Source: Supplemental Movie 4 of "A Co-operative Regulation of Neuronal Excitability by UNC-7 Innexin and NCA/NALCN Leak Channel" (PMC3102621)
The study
The authors combine loss-of-function mutations in unc-7, which encodes a gap junction protein (innexin), and in the neuronal NCA channel, and compare the mutants by locomotion, synapse morphology, drug response and muscle recordings, to test whether the two channels interact genetically and functionally.

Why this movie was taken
It belongs to a set showing locomotion of wild type, unc-7, nca(lf) and combined mutants. The caption gives the genotype here as nca(lf); unc-7(e5): both redundant pore-forming NCA subunits (nca-2(gk5); nca-1(gk9)) and unc-7 (null allele e5) are lost. Each parent mutant was already known to move abnormally, in different ways. The view is a single panel of plain transmitted light, with no fluorescent marker, showing a worm on a culture plate. The frames carry no label, clock or scale bar; frame interval, magnification and any stimulation of the animal are not stated.

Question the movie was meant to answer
How does an animal lacking both NCA and UNC-7 function move, and what body posture does it adopt, and does it resemble either parent mutant or wild type?

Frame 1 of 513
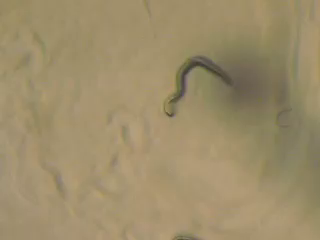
The animal is a single *C. elegans*, which crawls on its side by passing dorsoventral bends along its body. Muscle contracts on one side while GABA motor neurons help relax the other. Known wiring has command interneurons driving the cholinergic motor neurons, A-type for backward and B-type for forward movement. UNC-7 innexin forms gap junctions in this circuit, notably between command interneurons and motor neurons, while NCA, a relative of mammalian NALCN, carries a depolarizing sodium leak that helps keep neurons excitable. In earlier work, *unc-7* mutants move with kinked, irregular bends, whereas *nca(lf)* mutants "faint", halting and often straightening. Removing both tests whether the defects add, mask each other or produce something new.

Here the body wall muscles hold uneven curvature: one end is tightly hooked, the mid-body makes a broad bend, and the other end is nearly straight, rather than one regular sinusoid. Muscle can clearly still bend the body, so the worm is not limp or rod-straight. The hook could be a kink or simply a moment in a turn. Head and tail cannot be assigned with confidence, and a single frame cannot show whether this bend is travelling or fixed. The blurred dark object near the straighter end may be a pick, so later movement could be touch-evoked.

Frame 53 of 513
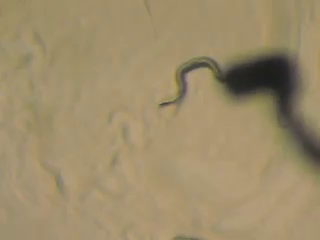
The worm re-bends both ends of its body without travelling, so its motor circuit and muscles are active but are not producing propulsion. The far end uncurls its first hook by about frame 13, curls to the opposite side by about frame 30, then opens and starts back again by frame 53, leaving a faint imprint where it had lain. The mid-body arch stays almost in place. The hook in the first frame was therefore a transient bend, not a fixed kink, and local muscles can alternate between sides.

The other end bends as the pick hovers near it. By about frame 44 that bend is already formed while a clear gap separates it from the still defocused pick, so it is more likely the worm's own movement than a push. Their later meeting at frame 53 may be only overlap. In wild type, touch near the tail drives forward movement through PVC and B-type neurons, and touch near the head drives reversal through AVD and AVA. No escape is visible yet. Local bending without a wave carrying the body along could mean poor coordination between segments or weak drive, but this is too early to judge.

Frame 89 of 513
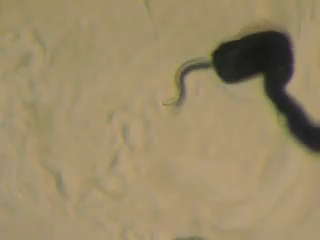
The worm still does not escape, even as the pick reaches its plane and tugs it, though its motor circuit keeps bending the free end. Over the first third of the interval that end swings inward, with the pick still out of focus and the rest of the body quiet, so its muscles can alternate sides locally. No wave visibly travels along the body to carry it away.

The pick then clearly drags the animal. Around frames 82 to 84 it slides away from the mid-body, the arch flattens at once and the free end is drawn in by several hundredths of a body length. As the pick moves back, the free end slides out again into a shallow hook by about frame 88, while the part of the body next to the pick stays nearly straight. The movement runs through the whole body in step with the tool, so this flattening is passive stretch and I would not call it fainting. It also makes contact nearly certain here, unlike the possible overlap at frame 53. The pick hides the other end, which could be responding unseen. Head and tail remain unsettled, as does whether sensation or motor output limits escape.

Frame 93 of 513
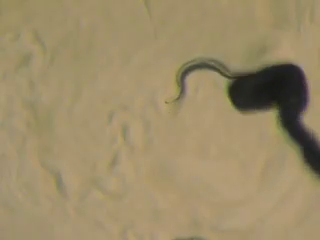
The worm still makes no escape while the pick is against it, and almost all of its shape change happens where the pick meets the body. The mid-body, nearly straight on its way into the pick at frame 89, arches again as the pick slides sideways across the worm. The arch deepens gradually and then most with the pick's largest step, just before frame 93, when more of the body emerges along the pick's edge.

Because the bend follows the pick so closely, it is best read as passive: the tool is probably dragging or pressing a flexible body. This supports the earlier view that the flattening was mechanical, not fainting. The free end stays almost where it was, its terminal hook opening only slightly, so no propulsive wave reaches it. It keeps its curvature, which fits residual muscle tone, though friction with the agar could also hold it. The covered end may still be responding unseen, and this interval is too short to call the animal unresponsive.

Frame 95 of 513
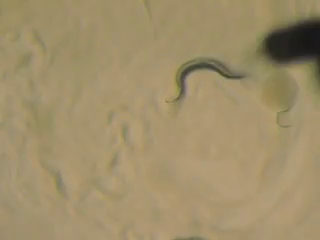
The worm keeps its shape as the pick lifts off, with neither elastic recoil nor an escape wave over these few frames. The mid-body arch, which I read as pushed into place by the pick, stays the same once that load is removed. Either body wall muscle tone is now holding the bend, or the thin water film and agar friction pin the body where it was left; posture alone cannot separate these. The persistent arch again argues against the straightened posture of an *nca(lf)* faint, though it does not show that the motor circuit is active.

The end that had been covered is now mostly exposed, extended and tapering rather than curled, so the earlier curl there has not persisted. Its tip is too blurred to tell head from tail or to exclude small movements. With the frame interval unknown, a delayed touch response remains possible; the coming frames, free of the pick, are the better test of self-generated movement.

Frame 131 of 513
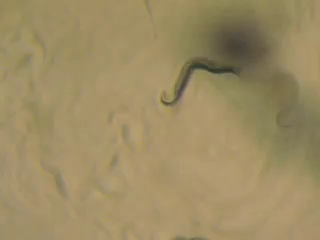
With the pick lifted off, the worm re-bends along its whole length, so its motor circuit is active; friction may have held the earlier arch, but it was not pinning the animal. The half nearer the pick flattens its smooth arch into a shallow opposite bend while its end turns the other way. Over the same early frames the far end begins to hook. Later the limb behind that hook straightens and the hook deepens further, leaving a sharp angle at mid-body.

The body slips only slightly toward the hooked end, by about a tenth of a body length. Segments are contracting and relaxing, but their bends do not combine into a regular propulsive wave. The angular posture resembles the kinking known for *unc-7* mutants more than a straight *nca(lf)* faint, which suggests poor coordination rather than absent muscle drive. This may be a delayed touch response or spontaneous activity. The hooked end looks finer than the blurred opposite end, but that alone cannot tell head from tail.

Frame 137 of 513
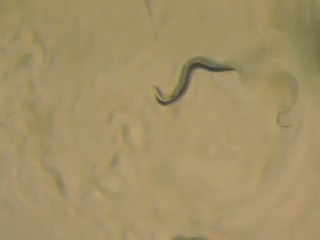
The worm now relaxes the kink seen at frame 131 into a smoother S, so the sharp mid-body angle was a passing state of muscle activity, not a fixed deformity. The hooked end uncurls step by step across the interval, its tip reaching outward while the bend behind it broadens. Muscle on the inside of the hook is probably relaxing as the opposite side contracts, though elastic recoil could contribute.

The body slips slightly toward the hooked end, and the opposite tip draws back from a faint groove in the agar. The mid-body crest barely shifts, so local re-bending still yields little propulsion. This begins while the pick is still nearby but defocused, and continues as it withdraws, so a fresh touch is unlikely to be the trigger.

The end now cleared of the pick also tapers to a fine point. With both ends tapering, head and tail, and therefore forward and backward, remain unassigned.

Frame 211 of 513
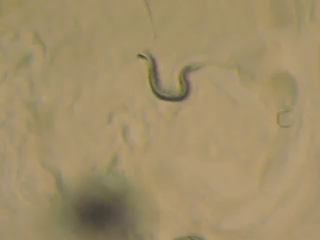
The worm now briefly propels itself, the first clear travel since the pick withdrew. Over the first half of the interval the formerly hooked end leads, advancing about a third of a body length and swinging to one side and then the other. The trailing end is drawn along the same curved path, leaving a groove, while the bends stay nearly in place on the agar. That is how a travelling wave looks in crawling *C. elegans*: curvature passes backward along the body as fast as the body slides forward. Segments can therefore bend in sequence, and the uncurling I described at frame 137 was probably the start of this glide.

The advance then stalls. The leading tip curls and reopens, and the mid-body U widens and tightens at its rear limb, with little net gain. Without NCA and UNC-7, motor drive is probably too weak or poorly coordinated to sustain the wave, but the worm stops bent, not straightened as in many *nca(lf)* faints.

The leading end has a blunter, probing tip and the trailing end thins to a pale thread, which suggests a head in front and forward movement. A blurred object, probably the pick, reappears only at the end, too late to trigger the glide.

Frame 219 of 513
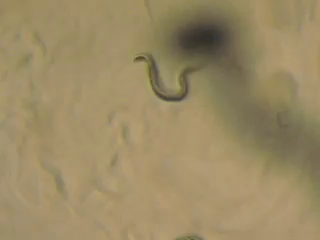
The worm remains stalled in its U, with only the leading tip still working. That tip bends steadily into a slightly deeper hook, while the mid-body and trailing limb hold their curvature and place on the agar, so the bend is not passed backward and drives no travel. If this end is the head, as it seemed during the glide, this is probably head flexion, which in *C. elegans* has its own motor neurons (such as RMD and SMD) and can continue while the body is halted. Loss of NCA and UNC-7 may therefore weaken mainly the body's motor drive, but that is a guess from one small movement.

The pick sweeps over the worm and ends above the trailing end. It stays defocused, with the body visible through its blur and undisplaced, so contact is unlikely. The tip was already bending before it arrived, and this cannot count as a failed touch response.

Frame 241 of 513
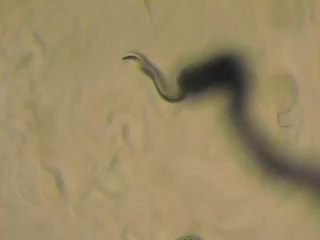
The stalled worm now opens its front half as the pick comes over its rear. The leading tip extends slightly at first, then the animal nearly stops until about frame 234. As the pick then moves over the rear limb, the tip shifts outward by under a tenth of a body length, and the limb behind it slants and straightens.

The pick is still soft-edged, much less sharp than when it dragged the body, so contact is uncertain and this is a weak touch test. The bottom of the U stays close to its old place, so the pick has not simply shoved the whole worm along. Posterior touch normally recruits PVC and B-type neurons for forward movement, so this could be a weak forward response, but spontaneous bending of the front fits as well. The pick hides the rear, and no full wave is visible.

Before being covered, the trailing end shows a long, fine taper typical of a tail, strengthening the case that the leading end is the head.

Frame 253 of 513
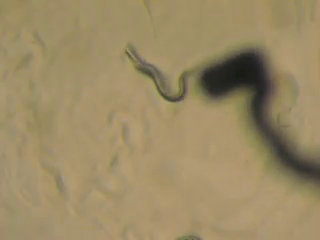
The worm's head keeps moving while its body stays halted. Assuming the leading end is the head, its hook opens until the tip is nearly straight by about frame 247, then swings slightly to the other side. Muscle inside the former hook is probably relaxing as the opposite side contracts, so the head circuit can still switch sides without NCA and UNC-7.

Most of this opening happens while the pick is still sliding across the rear limb, before it withdraws. The pick stays soft-edged, however, and as it clears the rear limb that part reappears in its old place, so a push carried along the body is unlikely. This makes active bending more plausible for part of the earlier opening too, though whether touch triggered it is unknown.

The uncovered rear limb remains bent, turning sharply into a thin tail that runs toward the pick. The head's new bend has not passed backward, so there is no forward escape so far. This again looks like a halt in a curved posture, fitting weak transmission from head to body, though agar friction may help hold that shape.

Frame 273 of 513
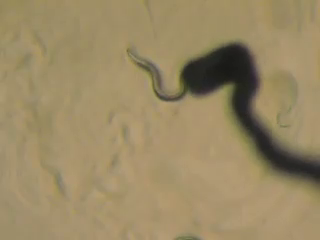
The worm shows no forward escape as the pick comes back over its rear, only a small rearrangement of the body behind the head. As the pick slides over the thin tail and then most of the rear limb, it comes closer to the worm's focal plane, so contact is possible but not certain. The leading tip does not advance and even draws back slightly. The limb behind it bows gradually outward, and the U widens toward the head.

This could be weak muscle bending, perhaps the head's earlier swing spreading a short way backward. Some of it seems to start while the rear limb is still visible, but later pressure on the tail could equally buckle a body held in its groove. If the tail is being touched, it has yielded no propulsion so far. Failed sensation is a real alternative to weak motor drive: in other work, *unc-7(e5)* touch neurons respond poorly to touch because UNC-7 hemichannels are needed there (PMC7010410).

Sharper focus shows a slimmer leading tip than before, so its bluntness is poor evidence for a head; that assignment rests mainly on the glide and the longer, finer tail.

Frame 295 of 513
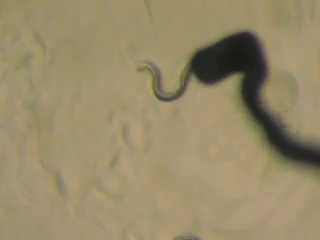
The worm slips slowly backward under the pick, taking the head assignment as correct. The leading tip draws back by perhaps a sixth of a body length along its own path, leaving an empty groove ahead of it, while the bottom of the U stays in place and the body passes through it. That pattern, like the earlier glide but in the opposite direction, fits a weak reversal wave, in which A-type neurons would normally drive the body muscles.

The withdrawal is gradual and mostly happens while the pick shifts little, which makes simple towing less likely, though a caught tail remains possible because the rear is hidden. Toward the end the tip also hooks sharply away from its groove, probably an active head bend.

Posterior touch normally favours forward escape, so backward motion would be inappropriate here. The animal may be choosing direction poorly, the movement may be unrelated to touch, or my head assignment may be wrong. Either way, it does not straighten or faint.

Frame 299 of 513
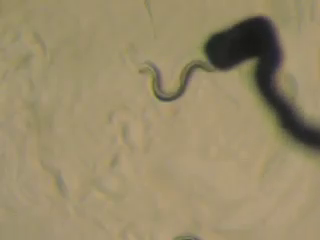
The worm keeps its bent posture as the pick slides off its rear, and the backward slip nearly stops. The head tip draws back only a few hundredths of a body length, still hooked, while the bottom of the U stays in place.

The uncovered rear runs over a smooth crest and thins toward a tail still partly hidden by the pick. This part of the body is curved rather than pulled taut, and it neither follows the departing pick nor springs back. That weakens the idea that a caught tail was towing the worm during the earlier withdrawal, so a weak active reversal becomes more plausible, though not proven.

The visible body now carries alternating bends in a fairly regular S, so this mutant can form a near-sinusoidal shape. What it lacks here is a wave passing along it to give thrust. Whether muscle tone or agar friction holds the shape is still unclear, and so few frames cannot exclude a delayed response.

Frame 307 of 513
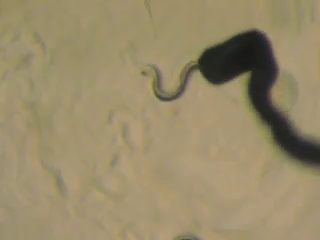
The worm stays halted in its S as the pick returns to its rear, with neither forward escape nor straightening. The pick first edges away enough to expose the whole tail, which tapers to a free tip and holds its bend. The tail is therefore not stuck to the tool at this moment, which further weakens towing as the cause of the earlier backward slip, though it may have been caught then and released since.

The pick then slides back over the tail and the crest ahead of it, with its edge now sharper, so renewed contact is likely. The U does not move, and the head tip only draws back and tucks in by a few hundredths of a body length. This is at most a remnant of the weak reversal or a small head bend. Posterior touch again brings no visible drive from the forward circuit, but a response could be delayed or hidden beneath the pick.

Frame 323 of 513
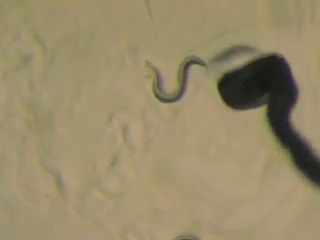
The worm's head opens as the pick gives its firmest push on the rear so far, but there is still no forward escape. The head tip stays hooked at first, then swings out of its hook within about one frame, near frame 313, exactly as the pick drives furthest into the rear limb. The old tip position remains as a faint imprint. The tip then points outward and lifts slowly without advancing. The bottom of the U hardly moves, which weakens a push carried through the body, but the opening is so abrupt and so well matched to the push that a passive shift cannot be excluded. If touch did evoke it, some sensory signal reaches the head circuit and the failure lies more in driving the body, although losing UNC-7 also blunts touch neurons in other work (PMC7010410).

The rear limb steepens and its crest tightens as the pick presses, then stays that way when the tail is freed. This is probably mostly passive bending, held by friction or muscle tone. The curved mark left beside the tail looks like a dent in the agar, making real contact much more likely.

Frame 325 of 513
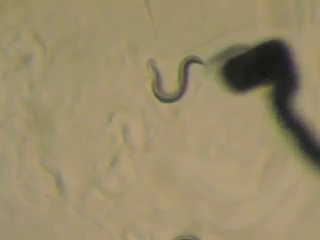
The worm remains halted in its S, but its head keeps working: the tip continues to swing away from its former hook, lifting and moving inward toward the line of the limb behind it, by only a few hundredths of a body length. A pale outline beside it marks the groove it has just left. The swing is probably active head bending, because the pick is clear of the body and lifting out of focus, while the bottom of the U, the crest and the tail stay essentially in place. Because the head goes on moving in the same direction after the pressure ends, the earlier opening is harder to dismiss as a purely passive push.

The head bend does not spread backward, so there is still no escape just after contact. The mark beside the tail stays put as the pick moves, supporting a dent in the agar and therefore real contact. A delayed response remains possible after so few frames.

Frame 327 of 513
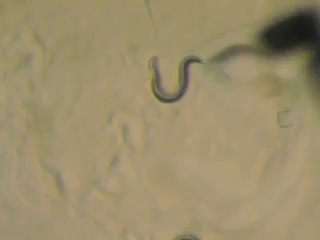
The worm's head goes on swinging in the same direction, now toward the inside of the U. The tip shifts by a few hundredths of a body length, straightening the bend behind it and leaving a clear outline where it had been. The movement is steady, with the pick clear and withdrawing and the bottom of the U still, so it is probably active head bending rather than a push. The tail tip also draws in by a few hundredths of a body length. That could be the body beginning to slide forward, but it is too small to be sure, and no bend has visibly passed backward. Head drive only weakly relayed to the body still fits, and a delayed touch response remains possible.

The retreating pick exposes more of the mark behind the tail, now a long, arched band roughly continuing the body's line. It could be the worm's own track or a scrape by the tool, so it is weaker evidence of contact than I suggested.

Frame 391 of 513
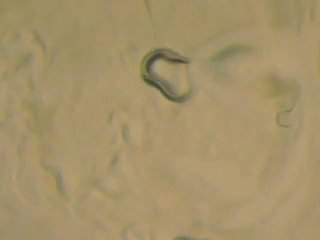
The worm makes its second clear forward glide, the longest so far. The head first reaches out and then curves toward the inside of the U, advancing steadily by nearly half a body length. The thread-like tail leaves the crest and draws down the rear limb along the body's own path, leaving a faint groove. The bottom of the U shifts only a little as the body slides through it, so a bend begun at the head is now being passed backward. The tail's slight draw-in at frame 327 was therefore probably the start of this glide, and the head-to-body failure I inferred is intermittent rather than complete.

The pick is already clear of the body and soon leaves the view, excluding towing. This could be a delayed response to touch or spontaneous activity. B-type neurons can evidently drive some propulsion without NCA and UNC-7. Yet the head keeps turning mostly to one side, curling the animal into a deep, irregular C instead of alternating into a regular forward wave, and only at the end does it begin to straighten.

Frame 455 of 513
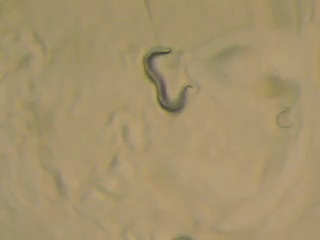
The worm ends its forward glide and reverses, this time with no pick nearby. The head first swings out of the C into a hook on the opposite side, while the tail still creeps forward slightly. From about frame 412 the head backs up along its limb, its hook opens, and it withdraws by roughly a fifth of a body length, fastest at the end. The tail pushes back out toward the end of its old groove and the rear bend deepens, while the bend behind the head stays nearly in place as the body slides through it.

A-type neurons are therefore probably driving a weak backward wave. In other work, losing UNC-7 coupling between AVA and A-type neurons disinhibits those neurons and biases worms backward, which could contribute here. Untouched reversal makes the earlier backward slip more plausibly active, and the now-clear blunt head and thread-like tail support the assignment. The body smooths into an S, so the deep C was transient rather than a sustained one-sided turn.

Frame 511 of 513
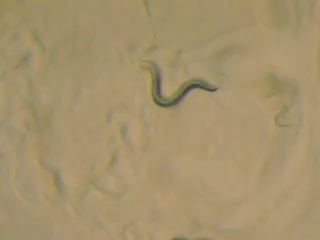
The worm resumes its reversal, still with no pick nearby, making this one of its more coordinated bouts of travel. It hesitates at first, its head swinging outward while its tail draws in slightly. From about frame 474 the tail end leads by roughly a quarter of a body length, past its old groove, and the head follows. The bends barely shift as the body slides through them, so the wave is travelling headward, probably driven by A-type neurons. UNC-7 and NCA are therefore not strictly required for a backward wave or a near-sinusoidal posture. This fits other work in which A-type neurons still oscillate without UNC-7 (PMC5780044).

The run then stalls around frame 502, the leading tip merely dipping while the head curls to the opposite side. The body ends curved, not straightened as in many *nca(lf)* faints. A short, smooth reversal does not argue against an *unc-7*-like defect either, because *unc-7* mutants also begin reversals smoothly before they kink and stop (PMC2694797). Movement remains intermittent and short-lived, below what wild type usually sustains.

The leading tip looks darker and blunter than before and the head pale, but the thread-like tip this end showed earlier, and the head's pale, searching tip, still make it very probably the tail.

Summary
In *C. elegans*, command interneurons drive motor neurons that pass dorsoventral bends along the body. UNC-7 gap junctions help distribute this drive, and the NCA sodium leak helps keep neurons excitable. Lacking both, this worm still bends throughout its body but turns bending into travel only intermittently. Frames are the only available clock.

Early on it re-bent almost in place while a pick approached, tugged and pressed it (frames 1–95), then made a transient kink (131). It glided forward after frame 131 by about a third of a body length, then stalled in a U (by 211). As the pick hovered over and then pressed its rear (241–323), it showed local end bending and a weak backward slip toward the pick (273–295), but no brisk escape. With the pick withdrawing and then gone, it glided forward again by nearly half a body length, curling into a deep C (327–391), then reversed (about 412–455 and 474–502). It ended halted in an S (511). The pale, probing end that led both glides is very probably the head, and the other end thins to a thread-like tail.

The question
The double mutant moves in short bouts separated by stalls, gaining well under a body length per bout, and halts with deep bends (211–219, 299–327, 511). In the companion films, the *nca(lf)* animal makes a short run after touch and then halts almost straight, with its end-to-end distance about 0.95 of its length. The double mutant stays far more curved, at about 0.2 to 0.8 of its length in frames free of the pick, and does not straighten. The *unc-7* animal curls into deep loops, which this animal's deep C recalls, although it kinks less severely. Wild type travels about a body length without interruption in a regular wave. With UNC-7 restored in neurons, the double mutant adopts shallower bends again (about 0.8 to 0.9). Posture therefore resembles *unc-7* more than *nca(lf)*: losing UNC-7 seems to prevent the straight faint without restoring sustained movement. Short forward bouts and initially smooth reversals also fit descriptions of *unc-7* mutants (PMC2694797). Single animals, a handling pick and unknown timing make this suggestive, not conclusive.

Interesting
1. The head kept bending while the body stayed halted (219, 253, 323–327). Its circuit may depend less on UNC-7 and NCA than the body's. Other kinkers also swing the head without passing the bend on, when forward and backward motor neurons compete (PMC5780044). Low confidence. Test with calcium imaging of head and ventral cord motor neurons, and with cell-specific rescue.

2. The body stayed bent during stalls (211–219, 299–327), unlike the straight *nca(lf)* halt. Loss of UNC-7 may let motor neurons keep exciting muscle despite the missing NCA leak, or agar friction may hold the shape. The observation is firm, the cause a guess. Test by recording from muscle and imaging muscle calcium in all four genotypes, with and without neuronal UNC-7.

3. Clear contact (82–93, 312–323) brought no prompt escape, yet the longest glide followed pick withdrawal (327–391), and reversals followed without it (412–502). The touch response might be delayed, blocked by the tool, or lost at the sensor, since UNC-7 is needed in touch neurons (PMC7010410). Low confidence. Test with timed head and tail touch, unstimulated controls, and imaging of touch neurons, PVC and AVA.

